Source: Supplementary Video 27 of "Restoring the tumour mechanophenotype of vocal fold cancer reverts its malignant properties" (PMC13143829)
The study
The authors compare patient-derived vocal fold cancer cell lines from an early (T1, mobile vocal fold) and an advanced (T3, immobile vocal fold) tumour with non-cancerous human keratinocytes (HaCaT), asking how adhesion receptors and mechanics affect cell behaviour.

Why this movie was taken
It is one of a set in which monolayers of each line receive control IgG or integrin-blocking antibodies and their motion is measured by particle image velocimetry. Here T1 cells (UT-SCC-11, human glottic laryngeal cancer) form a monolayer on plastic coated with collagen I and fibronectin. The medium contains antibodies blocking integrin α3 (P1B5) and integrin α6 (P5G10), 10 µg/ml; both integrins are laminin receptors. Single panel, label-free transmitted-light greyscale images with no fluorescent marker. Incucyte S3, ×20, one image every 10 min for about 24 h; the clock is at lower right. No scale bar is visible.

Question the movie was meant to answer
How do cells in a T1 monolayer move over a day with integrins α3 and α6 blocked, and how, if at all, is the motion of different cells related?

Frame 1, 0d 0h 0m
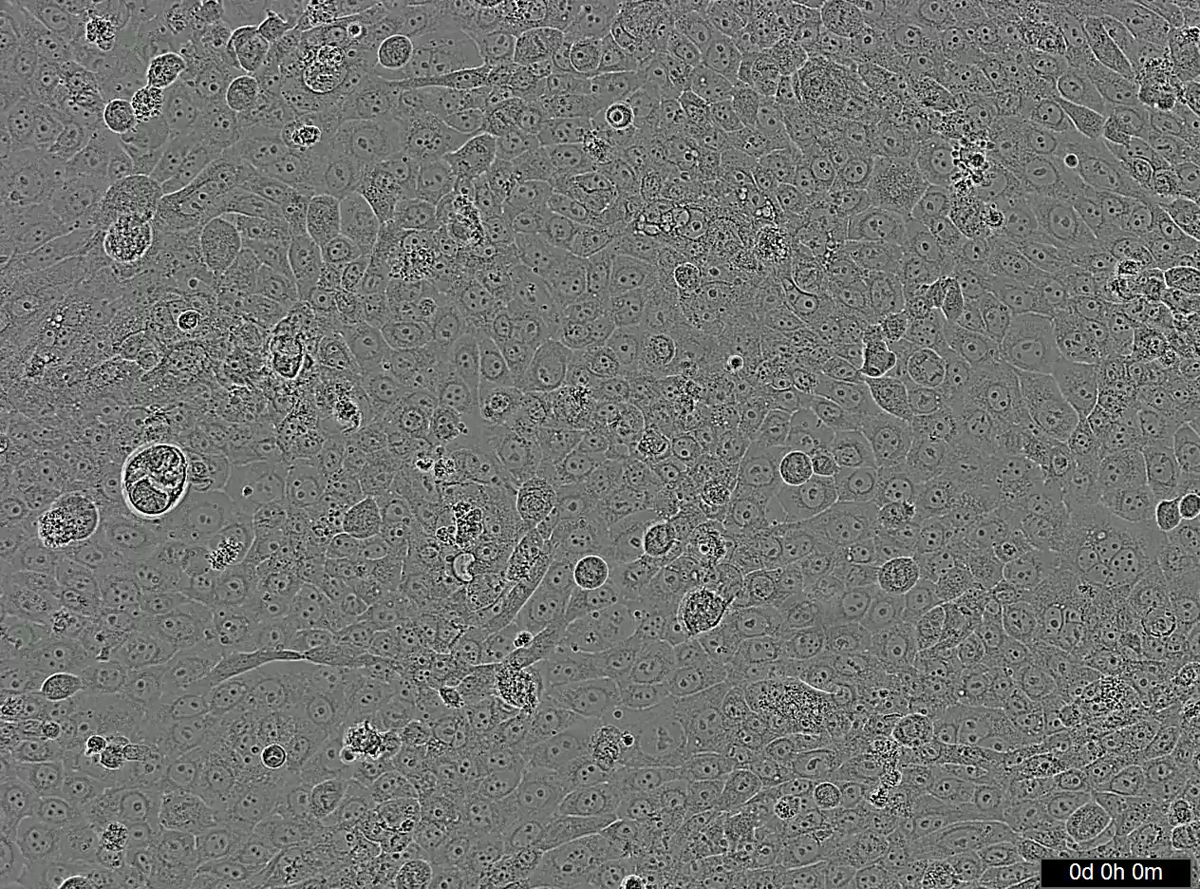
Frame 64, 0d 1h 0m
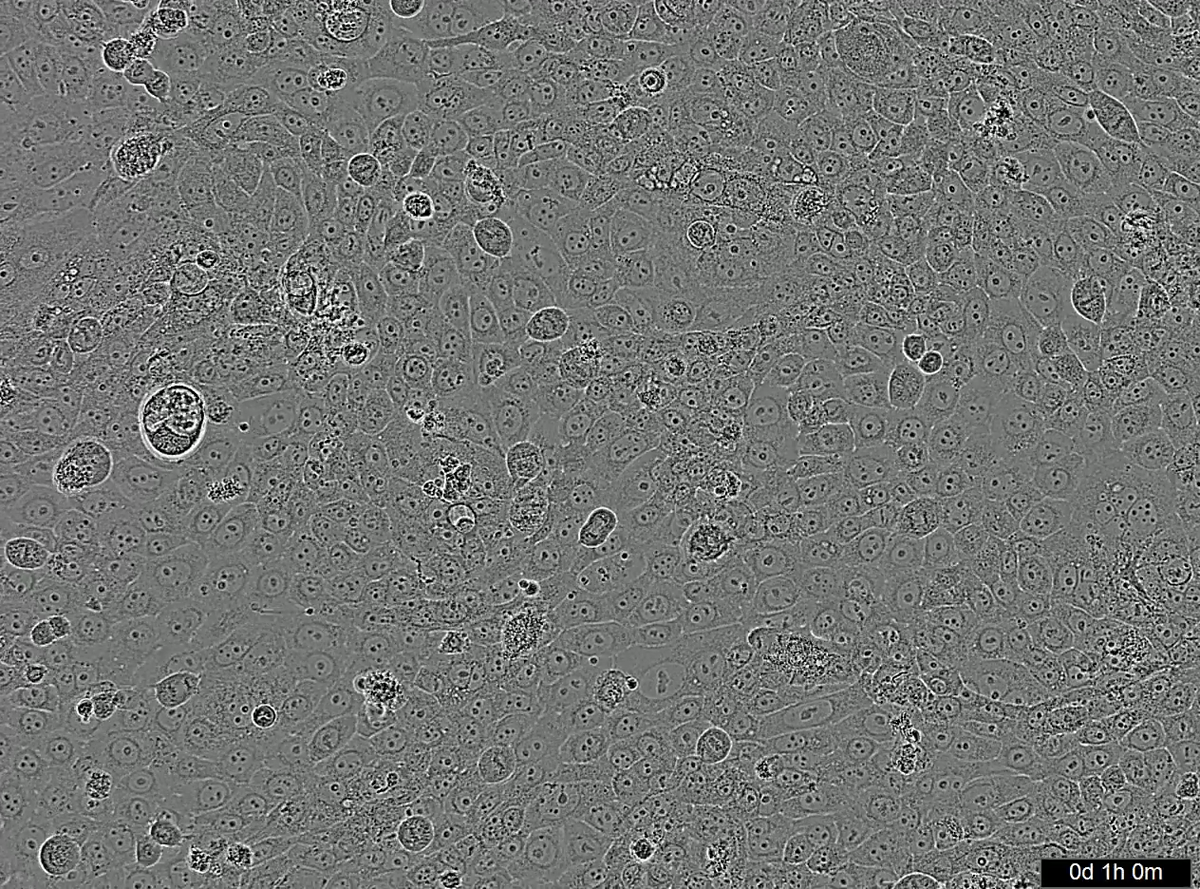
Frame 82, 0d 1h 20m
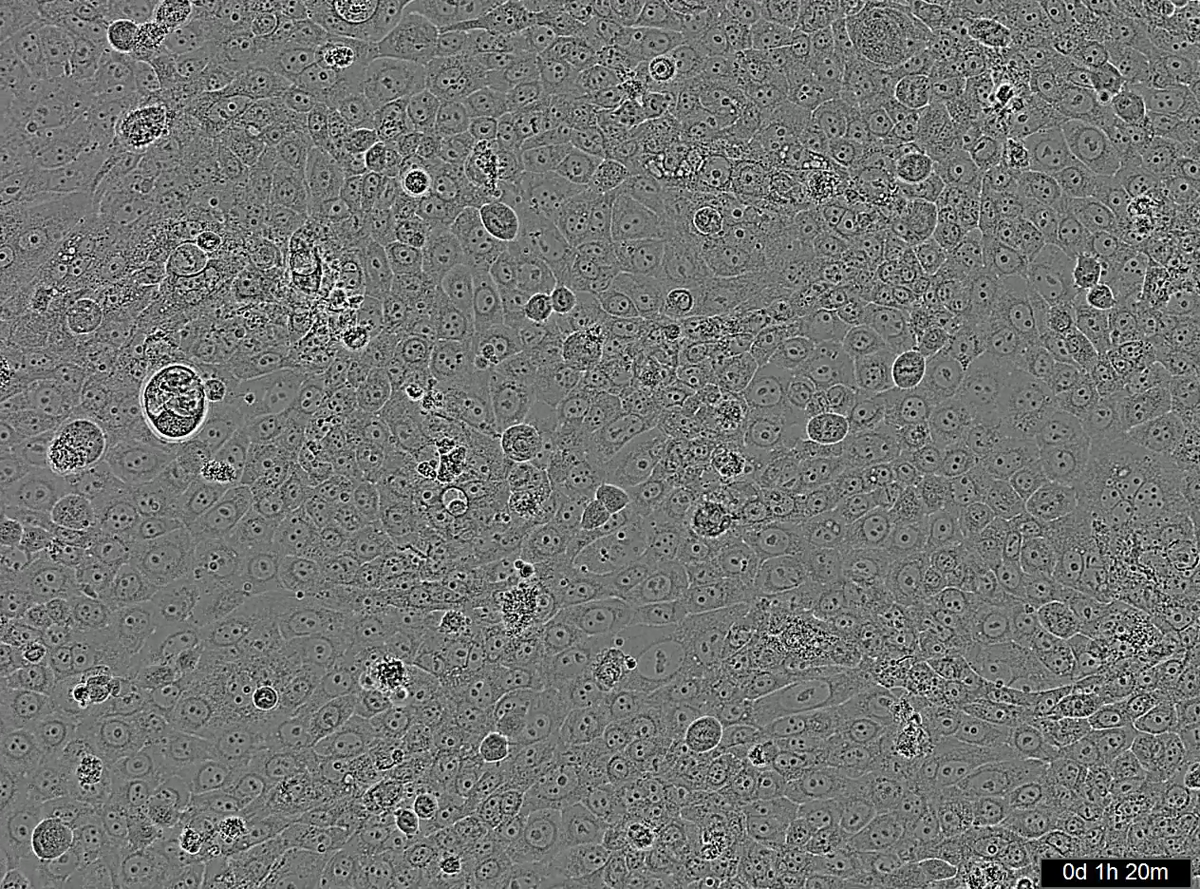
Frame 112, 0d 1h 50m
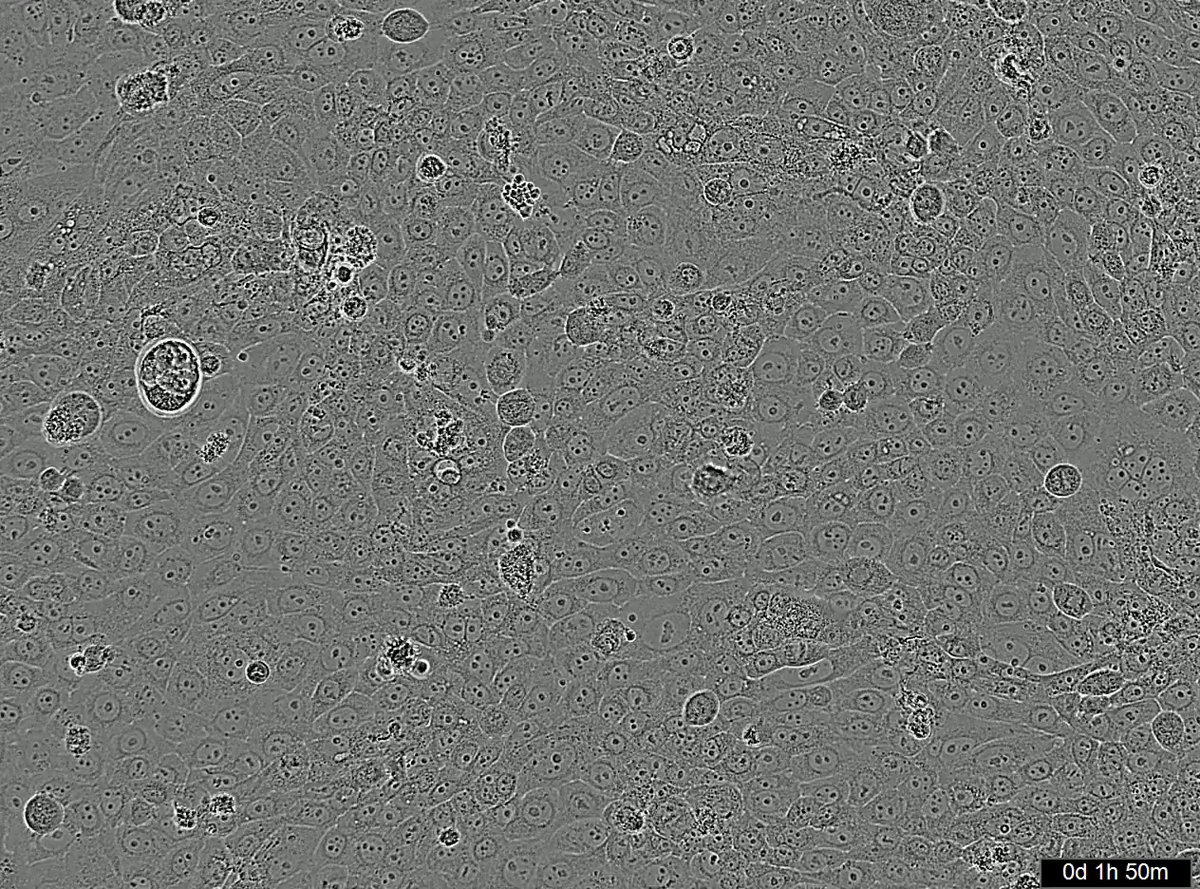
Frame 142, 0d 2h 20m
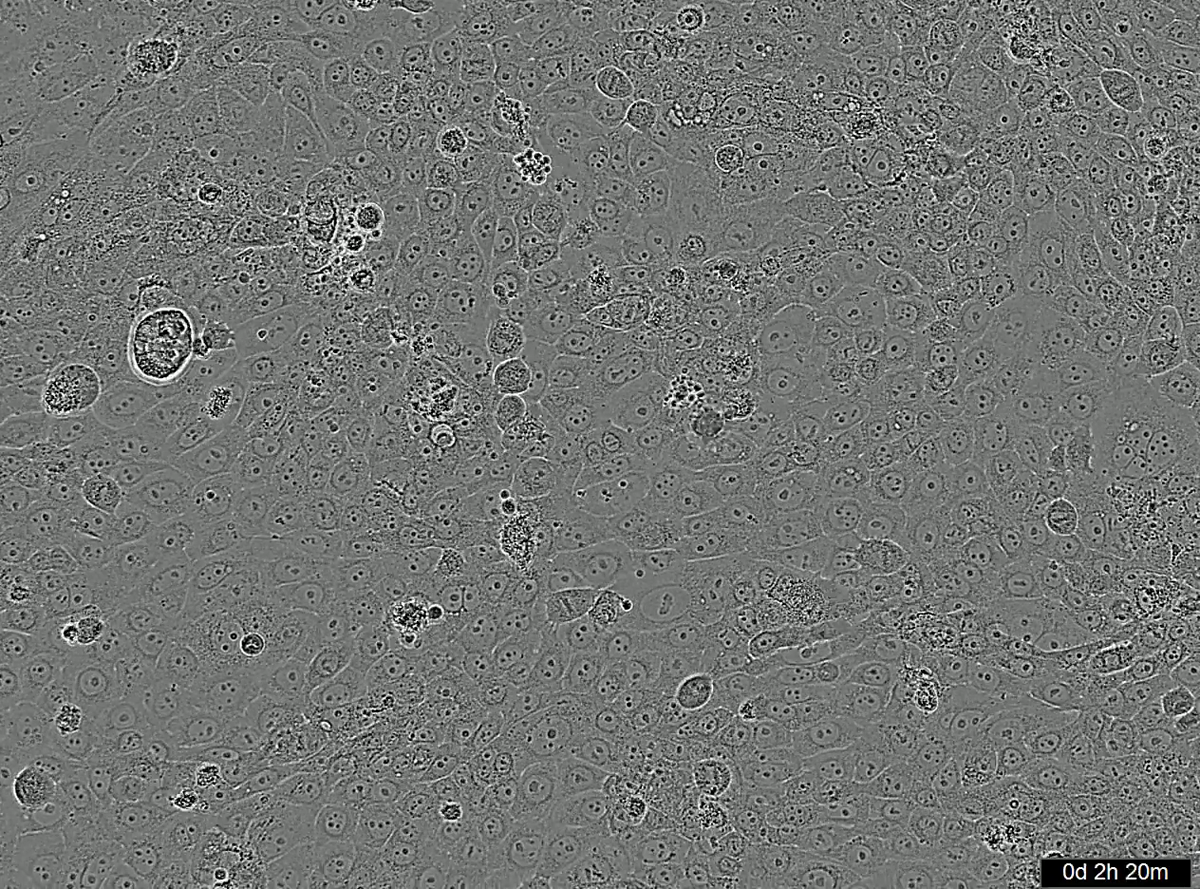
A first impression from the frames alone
A confluent, integrin α3/α6-blocked sheet streams one way long enough to replace most of the cells in view, with no free edge visible. In the frames, landmarks such as the compartmented body and the lower-left vesicle cluster travel in the same general direction all day. Cells leave at the top while new cells enter from below, and no gap opens. Confluent epithelia often jam, and motion in a closed dish must turn back somewhere. My inference is that the field is part of a much larger stream or rotation. Heading persists although both laminin-receptor α subunits are targeted, so traction probably comes from collagen- and fibronectin-binding integrins. According to my earlier summary the IgG field also streams, so the antibodies are not the cause.

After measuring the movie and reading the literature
Cancer cell sheet streams one way all day
A sheet of early vocal fold cancer cells with no visible free edge slides about 0.7 mm in one direction in a day, so that the cells first in view are replaced; the motion is real, but the source paper already reports it as flocking that survives integrin-blocking antibodies.

Three things cannot be tested here: flow across the whole well, an edge beyond the view, and which receptor pulls. What follows concerns motion seen in single fields.

The first reader saw a confluent T1 vocal fold cancer sheet, treated with α3 and α6 antibodies, streaming one way all day. The pixels bear this out. Velocimetry gives 325 px right and 897 px up, more than the field height, and the mean flow stays within 45° of its net heading in 134 of 136 steps. Points carried by the measured flow have all left by 22.7 h. No flat patch above about 2.5 cell areas appears in 137 of 137 images, while the same measure finds far larger ones in a sparser T3 field. The stream is not perfectly steady: it slows by about a quarter, and part of the motion is not shared.

Stage drift was the reader's own refutation test. Tiny fixed specks appear on averaging over time and stay put, apart from one shift of about 11 px right and 8 px down. The image jumps likewise at the same step in 6 of 6 wells, and speck jitter follows image jitter. The plate was nudged once, by 2% of the cell displacement.

Four of four T1 fields opened stream, the IgG control included; a T3 field does not, and a HaCaT control streams early, then slows. The antibody is therefore not needed. Each condition is one field. Three of four T1 headings point upward, so a shared plate bias is not excluded, although the β1 field goes left and the α3 field turns by about 100°.

Two inferences remain untested. A larger stream or rotation is plausible, but curl is small. Collagen and fibronectin integrins as the motor are less likely than supposed: the usual ones carry β1, and the one β1-antibody field still runs at 43 µm/h. Incomplete block or αv integrins could explain that.

The source paper already calls this flocking, says that it survives anti-integrin treatment, and plots speed and alignment. Related work reports flocking in the same lines with EGF, edge-free keratinocyte streams millimetres wide, and whole-domain topology. In HaCaT, FAK inhibition stops sheet displacement, a reminder that matrix signalling can matter.

One loose end: published T1 α3α6 speeds are about 2.3-2.5 times mine at nominal scale, unexplained. Direction, alignment and turnover do not depend on it. The observation is sound and already in the source paper.

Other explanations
1. Stage drift or registration: excluded as the main cause (about 2% of displacement). Evidence: specks and the shared jump in 6 of 6 wells; different motion in those wells. If the specks were camera dust they would not test the stage; the well-to-well differences still would.
2. Open margin outside the view pulling the sheet: not excluded, about 10%. No free edge in 137 of 137 images, but a distant gap cannot be seen.
3. Plate-level bias (tilt, convection, position in well): not excluded, about 5%. For: 3 of 4 T1 headings point up. Against: the β1 field goes left, α3 turns by about 100°, T3 goes nowhere.
4. Antibody causes the streaming: rejected on one IgG field plus the paper's Fig. 3f and ED Fig. 4e.
5. Expansion by proliferation alone: unlikely; divergence 0.022/h is small beside the uniform motion, though a source outside the view is not excluded.

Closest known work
Nearest: the source, PMC13143829 (opened): same movie, treatment and conclusion. Left as new: only the plate-mark control and the turnover estimate, which are checks rather than findings.
PMC12866692 (opened): same T1/T3 lines and HaCaT; EGF-enhanced flocking; T1 and HaCaT keep neighbours, T3 exchanges them; partly connexin-dependent. Differs: EGF after serum deprivation, no integrin antibodies in the passages read.
PMC6131553 (opened): edge-free HaCaT cohorts several millimetres across after serum deprivation and re-stimulation; unsynchronised confluent cultures mostly uncoordinated. Differs: non-cancer, needs quiescence exit.
PMC11023523 (opened): circular HaCaT domains order by vortex-antivortex annihilation, leaving one central +1 defect; a known answer to where such motion turns back. Differs: stimulated HaCaT.
PMC9371707 (opened): sheet displacement on quiescence exit; FAK, Rac1, EGFR and ERK inhibitors abrogate migration. Differs: HaCaT; it speaks for a need for integrin signalling there.

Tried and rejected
Stage drift: rejected. First single-speck jitter test gave weak and mixed correlations (-0.26 to 0.45); the stacked test replaced it. Neighbour rearrangement by patch tracking: T1 α3α6, 105 pairs, median relative displacement 10.4 µm in 4 h, 11% ending at more than 1.5 times the starting distance, 2% more than 100 px apart; only 16-23% of patches survived, and T3 and NC gave 6 and 1 pairs, so it neither supports nor refutes a solid flock. Swirl centre from curl: field too small. Gap search by flat patches: cannot separate flat cells from small holes; the T1 α3 field exceeds 10,000 px² in 7 of 137 images.

